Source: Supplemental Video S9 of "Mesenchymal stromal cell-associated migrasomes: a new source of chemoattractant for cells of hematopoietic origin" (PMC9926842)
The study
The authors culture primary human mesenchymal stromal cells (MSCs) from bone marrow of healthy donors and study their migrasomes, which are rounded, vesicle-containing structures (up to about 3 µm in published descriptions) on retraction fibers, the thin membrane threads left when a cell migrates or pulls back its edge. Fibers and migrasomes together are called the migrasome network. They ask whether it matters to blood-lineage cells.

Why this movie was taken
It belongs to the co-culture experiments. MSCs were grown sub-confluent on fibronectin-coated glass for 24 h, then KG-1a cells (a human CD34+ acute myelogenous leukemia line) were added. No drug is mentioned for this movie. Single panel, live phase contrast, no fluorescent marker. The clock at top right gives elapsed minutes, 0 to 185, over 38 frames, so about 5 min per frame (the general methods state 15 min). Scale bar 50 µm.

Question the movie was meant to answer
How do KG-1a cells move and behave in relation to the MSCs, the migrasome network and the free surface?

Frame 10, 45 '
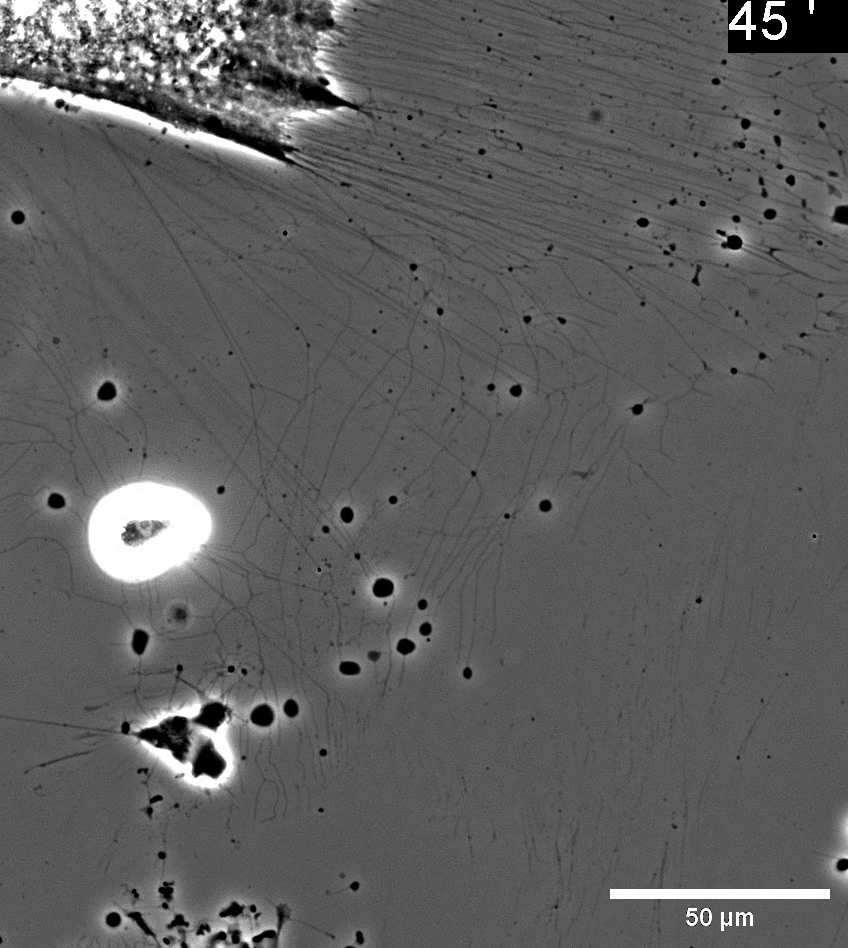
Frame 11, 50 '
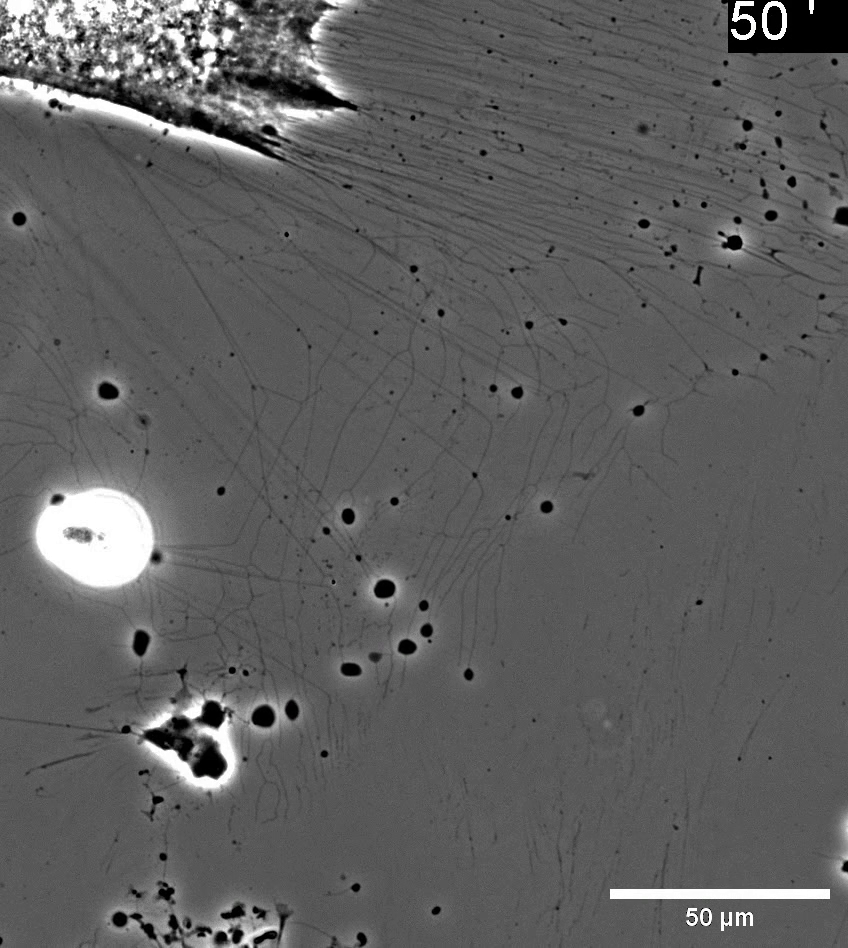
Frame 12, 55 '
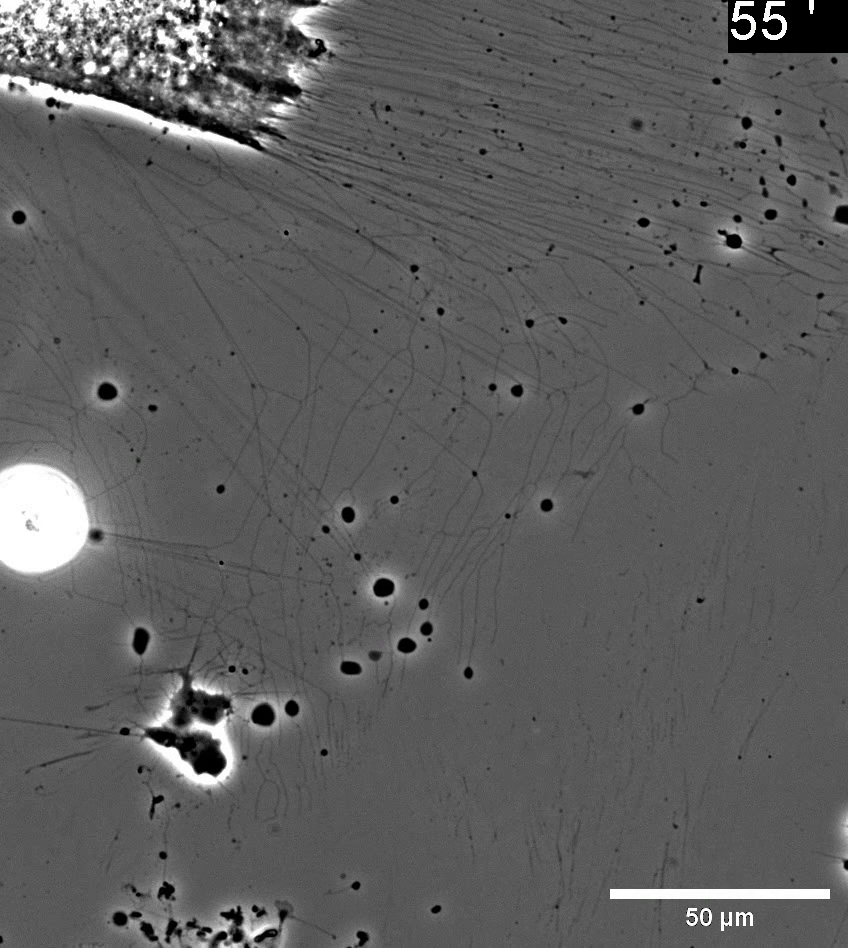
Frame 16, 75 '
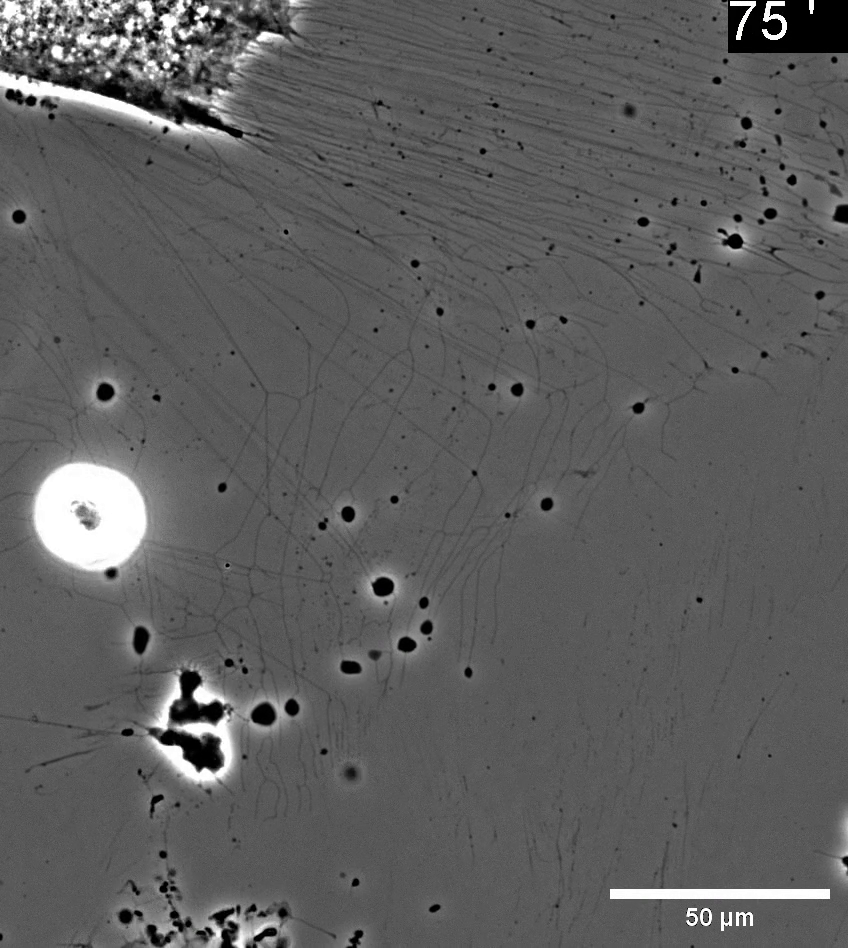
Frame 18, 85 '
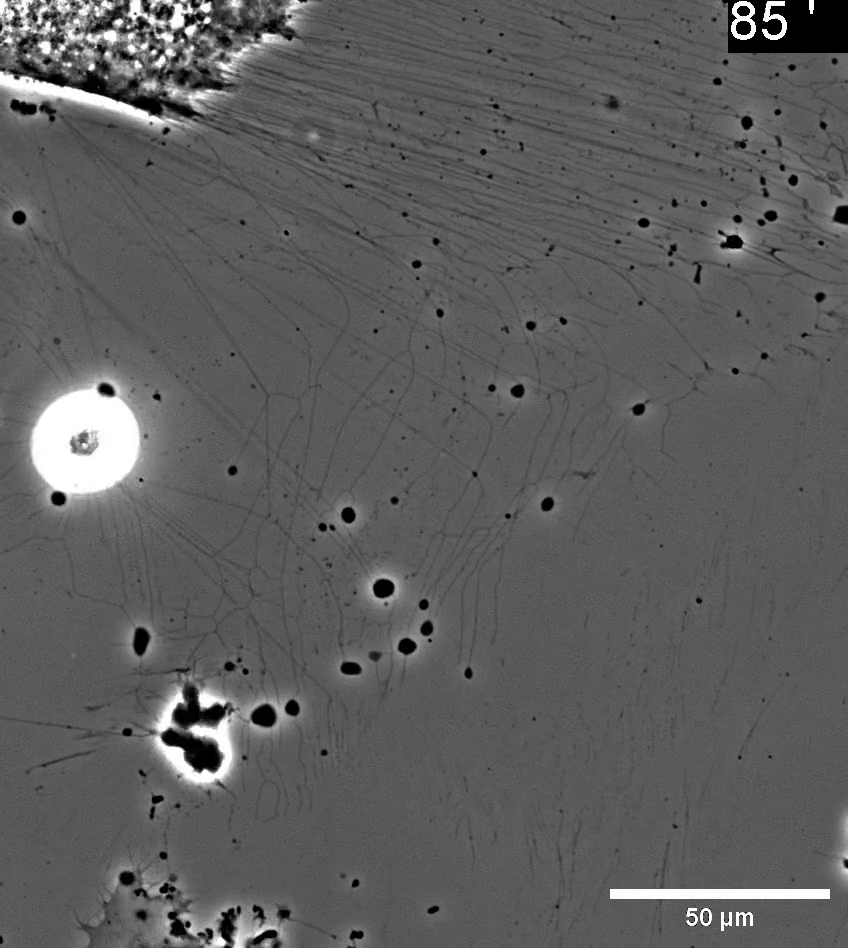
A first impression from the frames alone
The presumed KG-1a cell draws network fibers into a thread fan, reverses twice, then stays near one place as if leashed. Seen: threads converge on the cell's rear from 45 min, and at least one continues into a fiber that was there before the cell came. That fiber bends and follows the cell. The cell reverses at about 60 min and after 90 min, and from 110 min strays only a few micrometres with repeated returns. A body on a nearby fiber moves largely in step with the second retreat. Inference: the network may restrain a blood-lineage cell mechanically as an elastic tether, a function separate from cargo transfer. Lost propulsion or poor cell health could look similar.

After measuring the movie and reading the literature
Leukemia cell drags a stromal cell's thread
A leukemia cell crossing threads left by a stromal cell bent one traced thread into a V, trailed a fan of threads, turned back twice and then lingered, but nothing in the movie shows that the threads act as the leash that holds it.

The test that would decide whether threads leash this cell, cutting them with each cell type labelled, cannot be run on a movie. The measurements that can be made mostly speak against a strong leash.

MSCs leave a branched web of retraction fibers. One KG-1a cell (identity from the caption) crosses it, turns back twice and lingers.

The pulling is seen in one fiber. Before the cell arrives it runs smoothly; after the cell passes leftward it is bent into a V joined to the cell by straight threads. By hand reading, the tip shifts about 6.4 µm with the cell between 45 and 55 min and eases back about 2.6 µm. Automatic matching could not follow that tip before frame 16. Five of six nearby junctions stayed in place apart from brief or poorly matched offsets, so the web as a whole is not dragged. Several fan threads were not there before and may be the leukemic cell's own.

A body on a nearby fiber moves with the second excursion (r=0.95 over seven steps). I had relied on it more; the census weakens it. Bodies moving over 1 µm are no commoner near the cell (5 of 23) than far away (13 of 56), unrelated bodies reach r=0.75, and bodies also move in Video S8 without any KG-1a cell.

For a leash: the cell is about 39 and 41 µm from the V tip at its two turns. Against: that is two turns of one cell, one at the frame edge. In the second excursion the tip stays still while threads lengthen and pivot. In the last 75 min the cell creeps 9.7 µm with no restoring tendency distinguishable from a random walk. Its steady slowing fits adhesion or failing propulsion equally.

Fans appear behind the cell in 3 of 3 KG-1a movies, but stalling in only this one. In S10 an elongated cell trails clearer fans, turns once, and leaves the view still trailing threads; in S11 the cell travels on.

The paper already presents this cell, in Fig. 5H, as captured by retraction fibers and retained, and tests CD166 as the adhesive. Supplement images could not be displayed; their legends were read. The nearest independent result is cancer cells adhering to and migrating along fibroblast membrane tracks (PMC10431708).

Capture is therefore published. What is left is a small detail: one fiber visibly bent by one leukemic cell, within a fan of mixed origin. The elastic leash is untested and, on the counts available, unlikely.

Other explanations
1. Elastic leash causes the reversals (about 10-15%). For: centre-to-apex distance peaks at 39.0 µm (f12) and 40.6 µm (f19), then is 26.4 µm at f38. Against: two turns of one cell, the first partly cut by the frame edge; apex still during the second excursion; no restoring tendency distinguishable from a random walk late; 0 of 2 other cells stall with a fan. S10's cell turns, then leaves trailing threads.

2. Only the cell's own trailing fibers (about 20% as sole account). For: several threads are new and straight; S10 shows similar rear fans; nearly all junctions stay put. Against: the V in a fiber seen before the cell came, hand-read.

3. Lost propulsion or poor health explains the late slow-down (about 30%, compatible with the best explanation). For: round, bright and slow after f19. Against: polarized at f10-12, no lysis seen.

4. Drift or halo artefact (<5% for the V and fan). Fixed bodies are still. Optical flow near the cell was halo-contaminated and discarded.

5. The body's co-motion is coincidence or its own fiber's movement (cannot be excluded; see).

6. SDF-1 attraction makes it linger: the paper's proposal, not testable here.

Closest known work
PMC9926842 (source, opened): reports capture, adhesion and retention of this same cell on retraction fibers. Left as new: one fiber bent by the cell, and the trailing fan.

PMC10431708 (opened, keyword passages): nearest independent paper. Cancer cells adhere to anchored membrane tracks left by fibroblasts through clathrin structures that pinch and engulf them, and migrate along them. Same: adhesion to another cell's residual membrane network. Differs: tracks guide and are erased; passages read do not describe dragging or restraint.

PMC7477119 (opened, keyword passages): breast cancer cells tethered to MSCs or osteoblasts are dragged by them; the coupling promotes movement.

PMC5668372 (opening only): platelets pull and kink fibrin fibers.

PMC11900186, PMC9950420 (openings only): retraction fibers under membrane tension, no foreign cell pulling.

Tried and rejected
Dense optical flow: halo-contaminated, discarded. Template tracking of the V apex before f16: match too poor, so the shift is hand-read only. Body co-motion as evidence of pulling: weakened, since movers are not enriched near the cell and bodies move in S8 without KG-1a. The f10-38 step correlation (r=0.71) is carried by a few steps around f16-21. Restoring regression: not distinguishable from a random walk. Elongation of the body at (140,640) continues as the cell comes closer, so not used. The S8 tracker has fixed thresholds, a 12-px gate and an approximate scale, so its count is rough. A check returned no output; rerun as a check. Supplement figure page not displayable.

